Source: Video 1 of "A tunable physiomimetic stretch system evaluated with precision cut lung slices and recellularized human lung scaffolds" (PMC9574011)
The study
The authors built a device that cyclically stretches thin lung slices to imitate breathing, and tested it with decellularised human lung slices (DLS), with or without H441 lung epithelial cells, and with living rat lung slices.

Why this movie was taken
It belongs to the mechanical characterisation of the device. It shows one mounted DLS (cut at 350 µm, cells removed by detergent), apparently seen from above in a single view, with no fluorescent marker described. The slice lies on an elastic silicone membrane, held by a silicone gasket (7 mm inner diameter) under a glass slide. A 6 mm piston below pushes membrane and slice upwards through a 7 mm hole; vacuum keeps the membrane on the piston on the way down. Culture experiments used 16 sinusoidal cycles per minute, 5% to 15% theoretical area stretch; settings, frame interval and exact camera for this movie are not stated. No scale bar or clock in the frames shown.

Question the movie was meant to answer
How does a mounted slice behave while the device runs, and does it stay in place on the membrane?

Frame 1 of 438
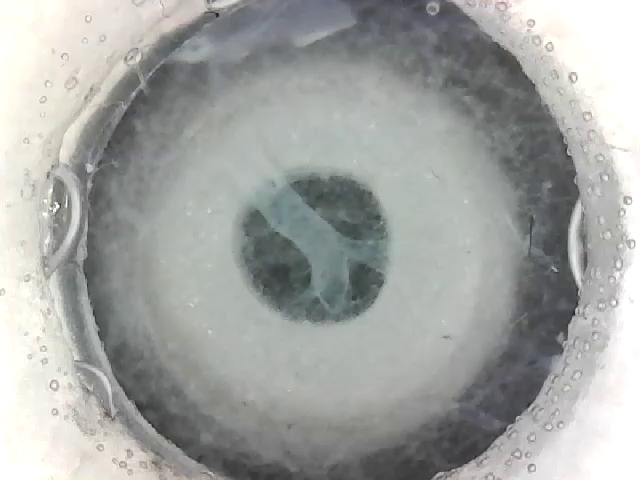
This slice is lung reduced to its extracellular matrix: detergent has removed the cells, so nothing here can contract, remodel or repair, and any movement must be passive. In living lung, breathing expands the alveolar walls; elastin supplies much of the recoil, while wavy collagen straightens and limits further stretch. The piston imitates this by doming the membrane beneath the gasket-clamped slice. The test is whether the matrix follows each stroke and returns without slipping, folding or tearing.

The parenchyma shows as a fine, pale, mottled mesh against the dark areas, as expected of thin alveolar septa that scatter light. A thicker, denser branching tract crosses the central dark disc and divides; it is probably the wall of an airway or vessel cut lengthwise, though its shape alone cannot say which. The broad pale ring and dark centre are probably the piston face and an opening in it seen through the slice, rather than tissue zones, since the tract continues faintly over the ring.

The matrix looks continuous across the well, with no obvious tear. The blurred ring edge may mean the piston is lowered, but one frame cannot establish stretch phase or attachment. The tract's branch point offers a landmark for both.

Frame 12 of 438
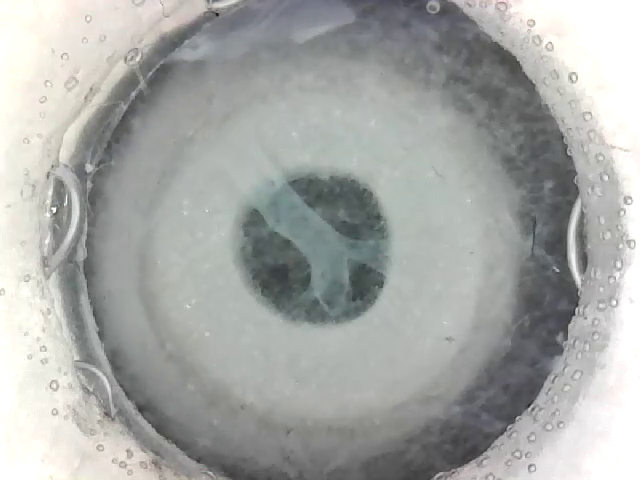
The slice is probably being carried upward and put under tension at the start of a piston stroke. Small marks on opposite sides of the matrix move slightly outward together, while the tract's branch point near the centre barely shifts, which is the radial pattern expected when a clamped sheet is domed. The displacement is only a few percent and could partly be magnification as the slice nears the camera, so it is not a strain measurement.

The septal mesh between the ring and the gasket loses its dark backdrop, progressively and mainly on one side. The matrix itself is unlikely to have changed this quickly; more likely the piston has come closer behind it. The one-sidedness suggests a slight tilt or off-centre contact, so loading may be uneven. The sharper ring step supports the earlier idea that the piston began lower.

The tract keeps its shape and its place over the opening, and no tear, fold or slip is visible. Recoil remains untested.

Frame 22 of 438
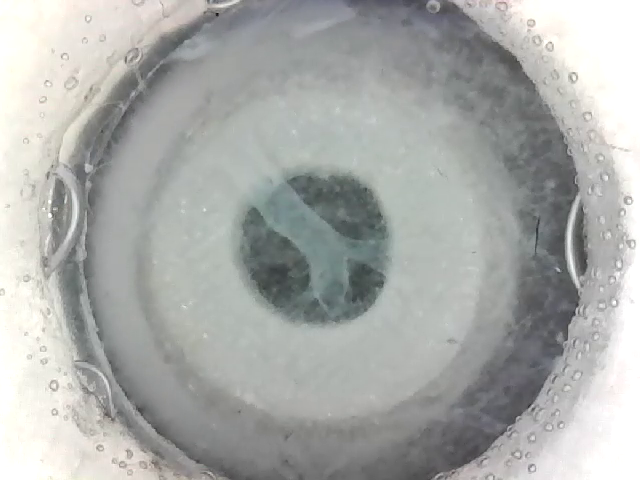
The matrix is still being loaded: the upstroke continues, and the tissue follows it smoothly, with no jump that would suggest sticking and slipping. Marks on opposite sides of the slice over the piston shift another 2% of their distance outward, while the tract's branch point stays almost still and the gasket edge does not move. The piston opening keeps its size over this step, so this is probably real radial expansion rather than magnification.

The clamp already shows its effect: the dark line nearer the rim moves only about 1.6%, and the fleck beside the gasket about half as far as the line.

At this small extension, elastin probably carries much of the load while wavy collagen uncoils, though the frames cannot resolve fibres. The tract keeps its shape, with no visible gap between its wall and the surrounding septa. On one side the pale backing now reaches almost to the gasket, while the opposite mesh stays darker, which strengthens the earlier suggestion of tilted or off-centre contact.

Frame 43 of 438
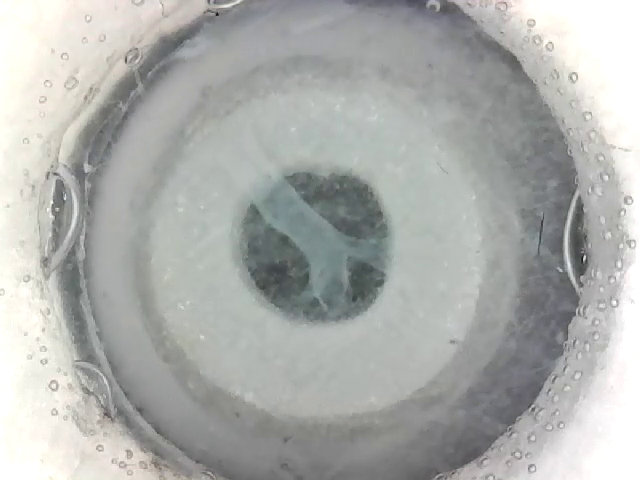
The matrix is still being stretched, without reversal but more slowly as it nears the top of the stroke. Dark marks on the septal mesh creep outward by roughly another 2% of their distance from the centre, bringing the total over the piston to about 6%, while the tract's branch point stays within a small shift of its place. The ring and its central opening, probably parts of the piston, do not visibly enlarge. That makes magnification a weak explanation for the displacement. More likely, the membrane and matrix extend together over the piston.

The bright fleck beside the gasket again moves only about half as far as the dark line further in, as clamping should cause. The mesh on the previously darker side also loses its dark backdrop, so contact is probably spreading there and the tilt matters less as the stroke rises.

The tract and surrounding septa deform without a visible tear or fold. Elastic return still cannot be judged, because unloading has not begun.

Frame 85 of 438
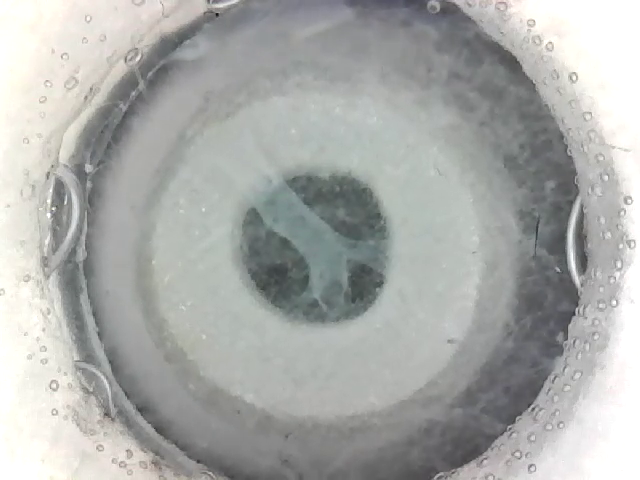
The matrix has passed its greatest stretch, about 6.5% of the distance from the centre for marks over the piston, and is beginning to recoil. The dark marks on the septal mesh stay almost still for much of the interval, then move back toward the centre, fastest at the end, reversing about a third of the outward travel seen so far. A slow turn followed by faster return broadly fits a sinusoidal stroke. The fleck beside the gasket shifts little, as expected of a sheet clamped at its rim.

With no cells left, this return is passive. Stretched elastin probably pulls the septa back, but the silicone membrane also shortens as the piston and vacuum draw it down, so the frames cannot separate tissue recoil from being carried along.

The mesh regains its dark backdrop on the side where contact came last, probably because the piston withdraws there first, consistent with the suspected tilt. The septa recoil in the same order: those on the late-contact side have given back about two fifths of their travel, while those over the piston on the early-contact side have given back less than a fifth. No fold or tear appears, but full return is still untested.

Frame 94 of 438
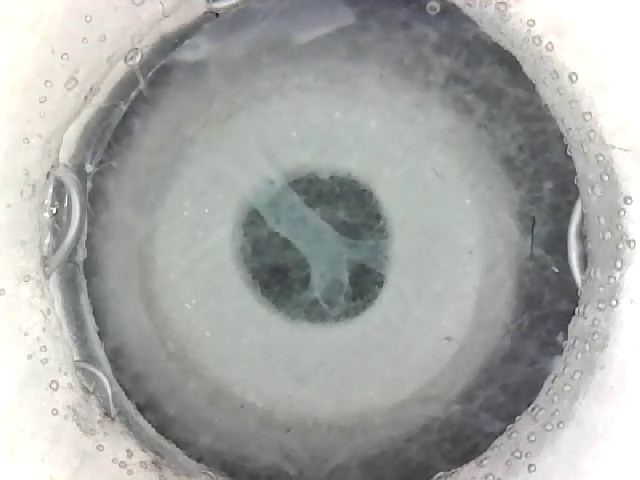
The matrix is still recoiling, smoothly and without a pause. Dark marks on opposite sides of the septal mesh move inward by a further 2 to 3% of their distance from the centre, so much of the earlier outward travel has now been recovered. The tract's branch point holds its place to within a small shift, and the fleck beside the gasket moves about half as far as the dark line further in, so the slice shortens radially toward the centre rather than sliding sideways.

Near the gasket, the side that gained its pale backing first now loses it, and septal mesh shows there against a dark backdrop. The side touched last lost its backing earlier, so this order supports a tilted piston. The softer ring step probably also reflects the piston dropping away.

No slack fold appears as tension falls, so the matrix keeps pace with the shortening membrane. Elastin recoil, adhesion to the silicone or both could explain this.

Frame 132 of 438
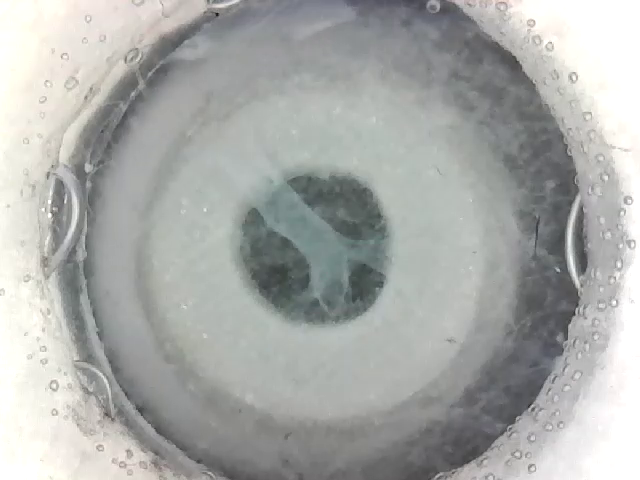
The matrix finishes its recoil, rests at the bottom of the stroke and is then stretched again, so a second loading is now under way. Dark marks on the septal mesh creep inward to their starting places, stay put for roughly a tenth of the cycle, then move outward rather abruptly, ending about 2% farther from the centre than at the start of the interval. The fleck beside the gasket moves about half as far as the dark line, the same radial pattern as in the first stroke.

During the rest the backdrop behind the septa also stops changing. The membrane is probably flat and the piston near its lowest position, but whether the drive pauses or the piston merely loses its pull on the membrane cannot be seen.

At rest the septa lie without a visible slack fold, within about 0.1% of their first positions, so the first stretch left no obvious permanent lengthening. This argues against slipping or sticking on the membrane. Tissue viscoelasticity could still dissipate energy, but that needs force measurements.

The pale backing again returns first on the same side, so the probable tilt belongs to the setup and loads the matrix unevenly in a repeatable way. The tract shows no visible tear or detachment.

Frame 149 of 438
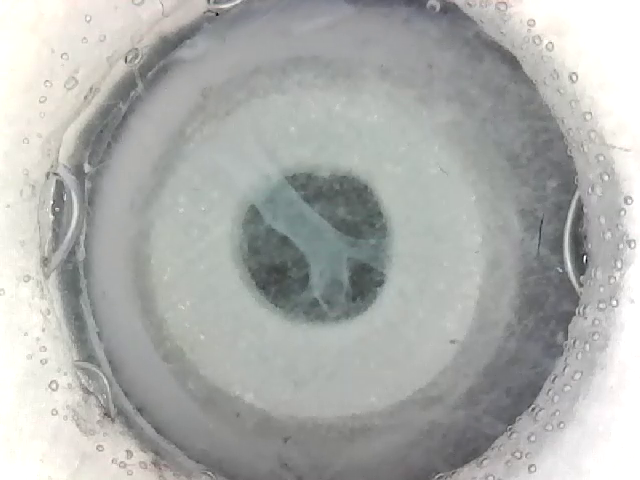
The matrix is still being loaded in its second stroke, and it extends steadily without a jump or reversal. Marks over the piston, on opposite sides of the slice, move outward by roughly another 2% of their distance from the centre, while the tract's branch point stays almost in place. The ring and its opening do not enlarge, so magnification again explains the movement poorly.

The dark line nearer the gasket moves only about as far as marks over the piston, although it lies well beyond them, where an evenly stretched sheet would move more. A dark mark just outside the bright ring, on another side, moves farthest of all, by about 2.6%. This suggests that outward displacement builds up to the piston edge and then falls toward the clamped rim, where the sheet probably slopes down. Seen from above, stretch along that slope is partly hidden, so strain there cannot be read directly.

Piston contact spreads toward the late side as before, and the septal mesh loses its dark backdrop there. The septa and tract show no visible fold, tear or separation, which supports repeatable passive deformation without obvious slip.

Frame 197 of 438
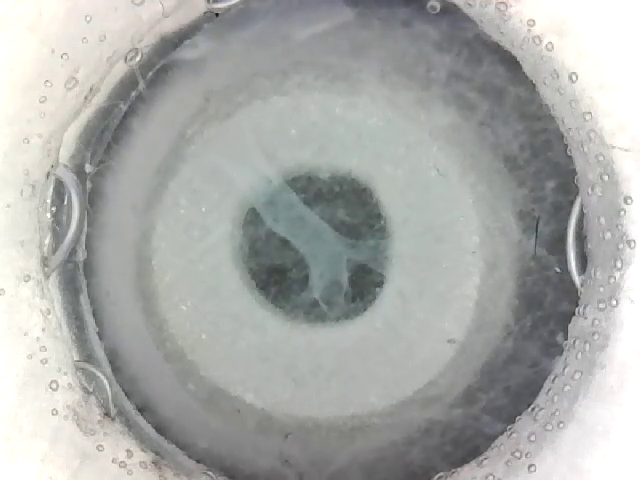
The matrix reaches the top of its second stroke and begins to recoil, repeating the slow turn of the first. Dark marks on the septal mesh advance a little, stay almost still through the middle of the interval, then move inward at increasing speed. Marks over the piston end about 1 to 3% closer to the centre than they began and the dark line nearer the rim nearly 2%. The matrix is therefore shortening radially rather than sliding sideways.

The septa on the late-contact side again regain their dark backdrop first, while the opposite side stays pale. The tissue follows the same order: the early-contact side has returned least, and the tract's branch point sits slightly toward that side, so the probable tilt releases the matrix unevenly but as it did before. At the turn, the marks neither creep nor jump, which would suggest slip, and the tract and septa show no visible tear. Passive elastin recoil still cannot be separated from the pull of the shortening membrane.

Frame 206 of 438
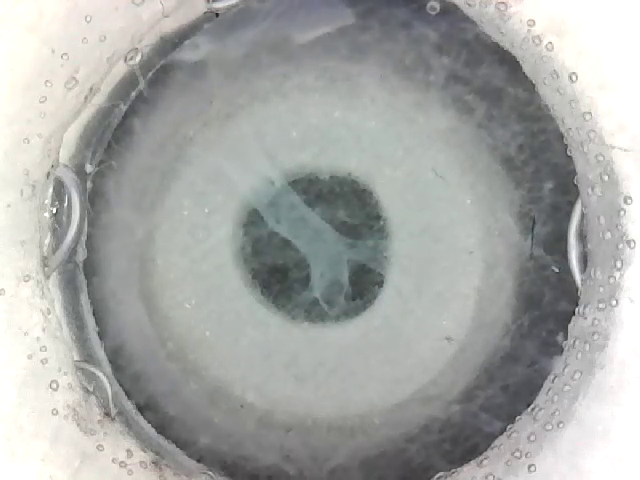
The matrix is in the faster part of its second recoil and shortens smoothly toward the centre. Marks on the septal mesh, over the piston and nearer the rim, move inward by about another 2% of their distance from the centre; the fleck beside the gasket moves roughly half as far as the nearby dark line, and the tract's branch point stays put.

On the early-contact side, the septal mesh now regains its dark backdrop, spreading inward from the gasket, and the ring step softens as the piston probably drops away. Fine strands near that rim become clearer, most likely through contrast rather than fraying.

The same release sequence occurred about 112 frames earlier, so the matrix is following a repeating stroke. That spacing would match 16 cycles per minute if the camera ran at 30 frames per second, which is a guess. No slack fold, tear or sideways drift is visible, supporting stable attachment over two strokes.

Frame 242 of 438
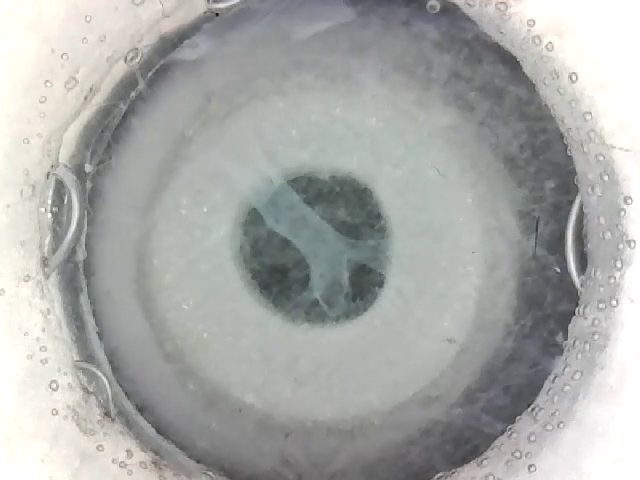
The matrix completes its second recoil, rests at the bottom of the stroke and is then stretched a third time. Marks on the septal mesh stand nearly still midway through the interval, for roughly a tenth of the cycle, then move outward quickly. The dark line and the marks over the piston end about 2% farther from the centre than they began, the fleck beside the gasket moves about half as far as the dark line, and the tract's branch point stays put.

On the early-contact side, the dark backdrop spreads behind the septa until the rest, then the pale backing returns. Matching contact states lie about 12 frames either side of it, so release and reloading nearly mirror each other near the low point. That supports the membrane staying with the piston on the way down, as the vacuum should ensure, and the matrix following it.

Fine strands at the gasket keep their anchorage, and at the low point no slack fold or tear shows. Marks return to within about 0.2% of their first positions, so two stretches have left no obvious permanent lengthening. Subtle collagen or elastin damage would be invisible here.

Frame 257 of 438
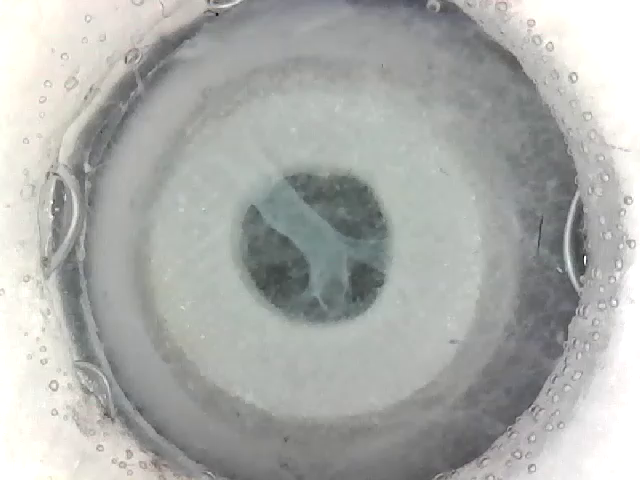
The matrix is being loaded for the third time, following the same path as before. Marks on the septa over the piston move steadily outward by about 2% of their distance from the centre. The dark line itself moves a little under 2%, and the fleck beside the gasket moves less than the line. The ring's opening does not enlarge, so the membrane is probably stretching the slice radially rather than merely bringing it closer to the camera.

On the late-contact side, the septa again lose their dark backdrop from the piston edge outward, with mesh near the gasket staying dark longest.

The branching tract looks unchanged, but that says little about its stiffness: so close to the centre, a 2% stretch would barely shift its edges. A thick, collagen-rich wall would probably extend less than alveolar septa, yet this view cannot show it. No tear, fold or jump is visible, so attachment still looks stable.

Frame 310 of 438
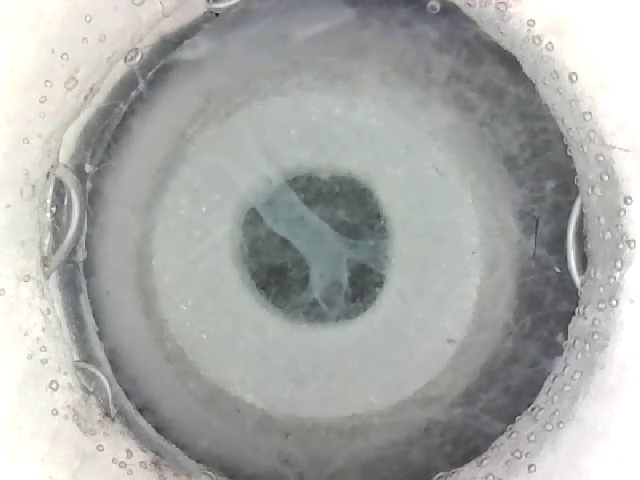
The matrix passes its third peak of stretch and begins to recoil. The dark line in the septal mesh drifts slightly outward and hardly moves for much of the interval, then travels inward, fastest at the end, finishing about 2% closer to the centre. Marks over the piston return by about 2 to 3% on the late-contact half but little more than 1% on the early-contact side, and the fleck beside the gasket moves less than the line. Septa on the late-contact side regain their dark backdrop first, as in earlier releases.

The second recoil reached much the same stage about 113 frames earlier, so the stroke period still holds, with no visible cumulative drift.

Soft collagenous tissues often soften over their first few loading cycles as fibres realign. That could be happening here unseen: the piston imposes the displacement, so softening would appear mainly as falling force. The repeatable motion therefore supports secure attachment, not unchanged stiffness. The septa and tract show no visible fold or tear.

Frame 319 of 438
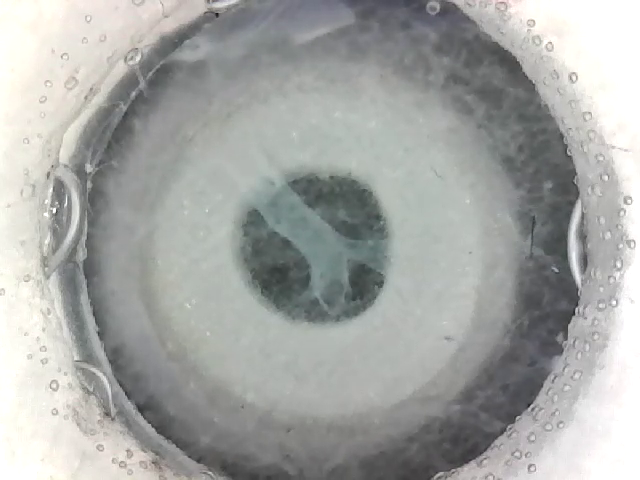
The matrix is in the faster part of its third recoil and shortens toward the centre without a pause. Dark marks on the septal mesh move inward by about 2% near the rim and 3% over the piston, while the fleck beside the gasket moves roughly half as far as the dark line and the tract's branch point stays put.

On the early-contact side, the dark backdrop returns at the gasket and spreads inward, exposing septa and fine strands that still reach the rim. The second recoil showed this state about 113 frames earlier, so release order and timing have repeated again.

In air-filled lung, surface tension supplies much of the recoil. The bubbles around the gasket suggest this slice is wet, so any tissue recoil here probably comes mainly from elastin and collagen, with the shortening membrane imposing the pace. No slack fold, tear or sideways drift is visible, so attachment still looks stable.

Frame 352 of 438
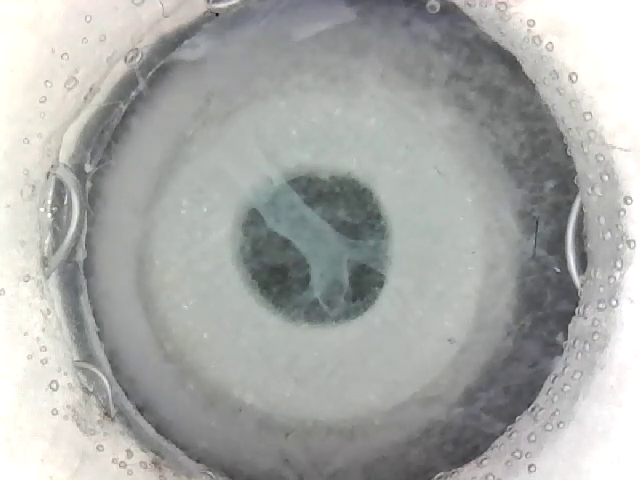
The matrix completes its third recoil, rests at the bottom of the stroke and begins a fourth loading. Marks on the septal mesh hardly move for roughly a tenth of the cycle, then set off outward quickly. They finish about 2% farther from the centre than they began, both near the rim and over the piston, while the fleck beside the gasket moves less and the tract's branch point stays put.

On the early-contact side, the septa stand out most clearly against their dark backdrop during the rest, then lose it as the piston probably closes in. Contact and mark positions nearly match about 11 frames either side, and this low point falls roughly 112 frames after the last, with marks within about 0.2% of their first positions, so the matrix shows no accumulated drift.

Rim strands keep their anchorage, with no slack fold or tear visible. In a recellularised slice, attached cells would probably feel this cycle through their matrix adhesions, but the suspected tilt could make local strain differ from the theoretical average.

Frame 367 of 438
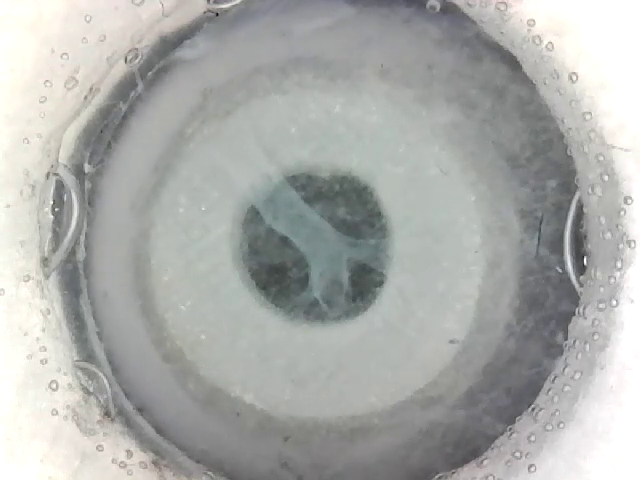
The matrix is being stretched a fourth time, extending steadily outward without a jump or pause. Marks on the septa over the piston, on both sides of the slice, move about 2% farther from the centre. The dark line nearer the rim moves a little under 2%, and the fleck beside the gasket moves less. The tract's branch point stays put. The third loading looked much the same about 110 frames earlier, so the matrix still shows no visible drift.

The dark line runs roughly along the rim, across the direction of radial pull. A slit in the septa would tend to gape under this load, but the line stays narrow, so it is more likely a fibre or a speck lying on the matrix. It tilts slightly as its upper end moves farther, which hints at locally uneven deformation, perhaps from mixed septal stiffness or the suspected tilt.

On the late-contact side, the septa lose contrast as the piston probably closes in behind them. No tear or fold appears.

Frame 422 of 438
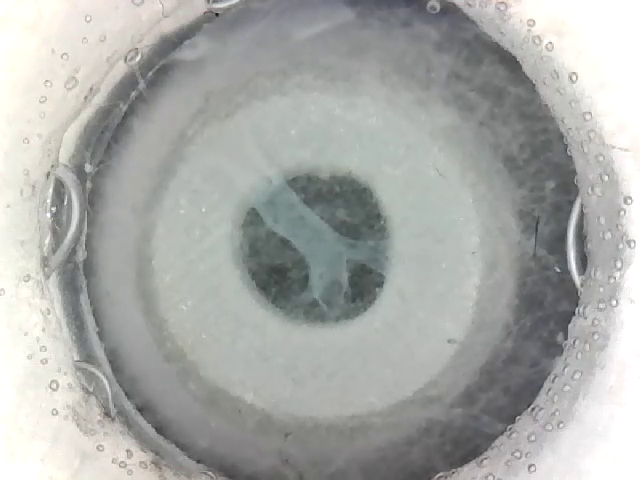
The matrix passes its fourth peak of stretch and starts to recoil. Marks on the septal mesh edge outward, hover around the middle of the interval, then move inward, fastest at the end. Marks over the piston finish about 1 to 2% closer to the centre than they began and the dark line about 1.5%, while the fleck beside the gasket moves less than half as far as the line. Septa on the late-contact side again regain their dark backdrop first and have recoiled most, while the early-contact side trails; the third recoil looked much the same about 112 frames earlier.

The dark line straightens by a few degrees as tension falls, undoing much of the tilt it gained during loading. That small rotation therefore seems reversible, which fits uneven stretching of an attached matrix better than slippage. Whether uneven septal stiffness or the suspected piston tilt causes it remains open. No tear, fold or drift is visible after four peaks, although longer-term fatigue is untested.

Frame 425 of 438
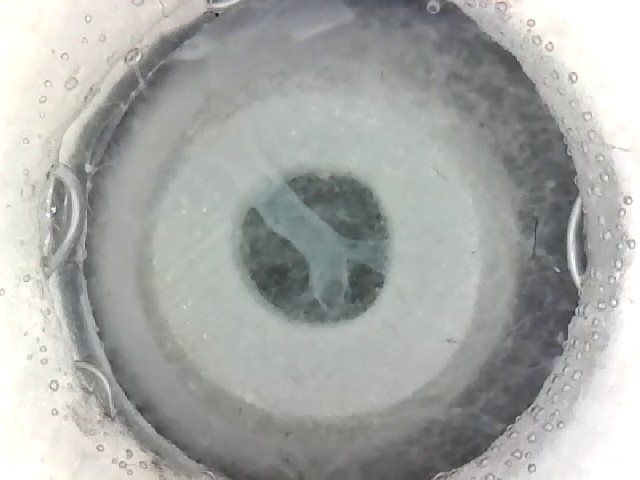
The matrix is moving into the faster part of its fourth recoil, and this brief interval covers only a small step of it. Marks on the septa over the piston move inward by a little over half a percent of their distance from the centre and the dark line nearer the rim by less. The fleck beside the gasket shifts barely at all, and the tract's branch point stays put, so the slice is still shortening radially around a clamped edge.

On the early-contact side, where return had trailed, the flecks over the piston now move inward most, by nearly 1%. A dark margin by the gasket widens slightly and the fine strands there stand out a little more, while the late-contact side is already dark. The piston is therefore probably withdrawing in the same tilted order as in earlier releases. The strands keep their attachments as tension falls, so their clearer appearance reflects backdrop rather than fraying. No slack fold or jump appears, which suggests the matrix is keeping pace with the shortening membrane.

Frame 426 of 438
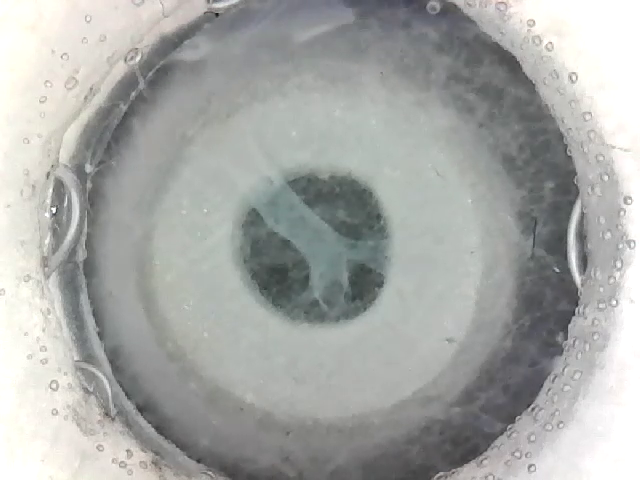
The matrix is still in its fourth recoil and moves inward more in this one frame than its recent pace would suggest. Marks over the piston and the dark line nearer the rim shift toward the centre by about 0.5% of their distance, nearly as much as over the previous three frames together. The preceding frame was almost a repeat, so this probably reflects uneven frame timing rather than a sudden slip or snap. The tract's branch point stays put.

On the early-contact side the dark margin beside the gasket widens and its inner border retreats toward the centre. Matrix strands crossing that margin gain contrast while the pale knot where they meet the rim stays fixed. The backing is therefore probably withdrawing beneath anchored tissue, rather than the slice pulling free of its clamp. Septa on the late-contact side darken too, so release now involves the whole slice. No slack fold or tear appears.

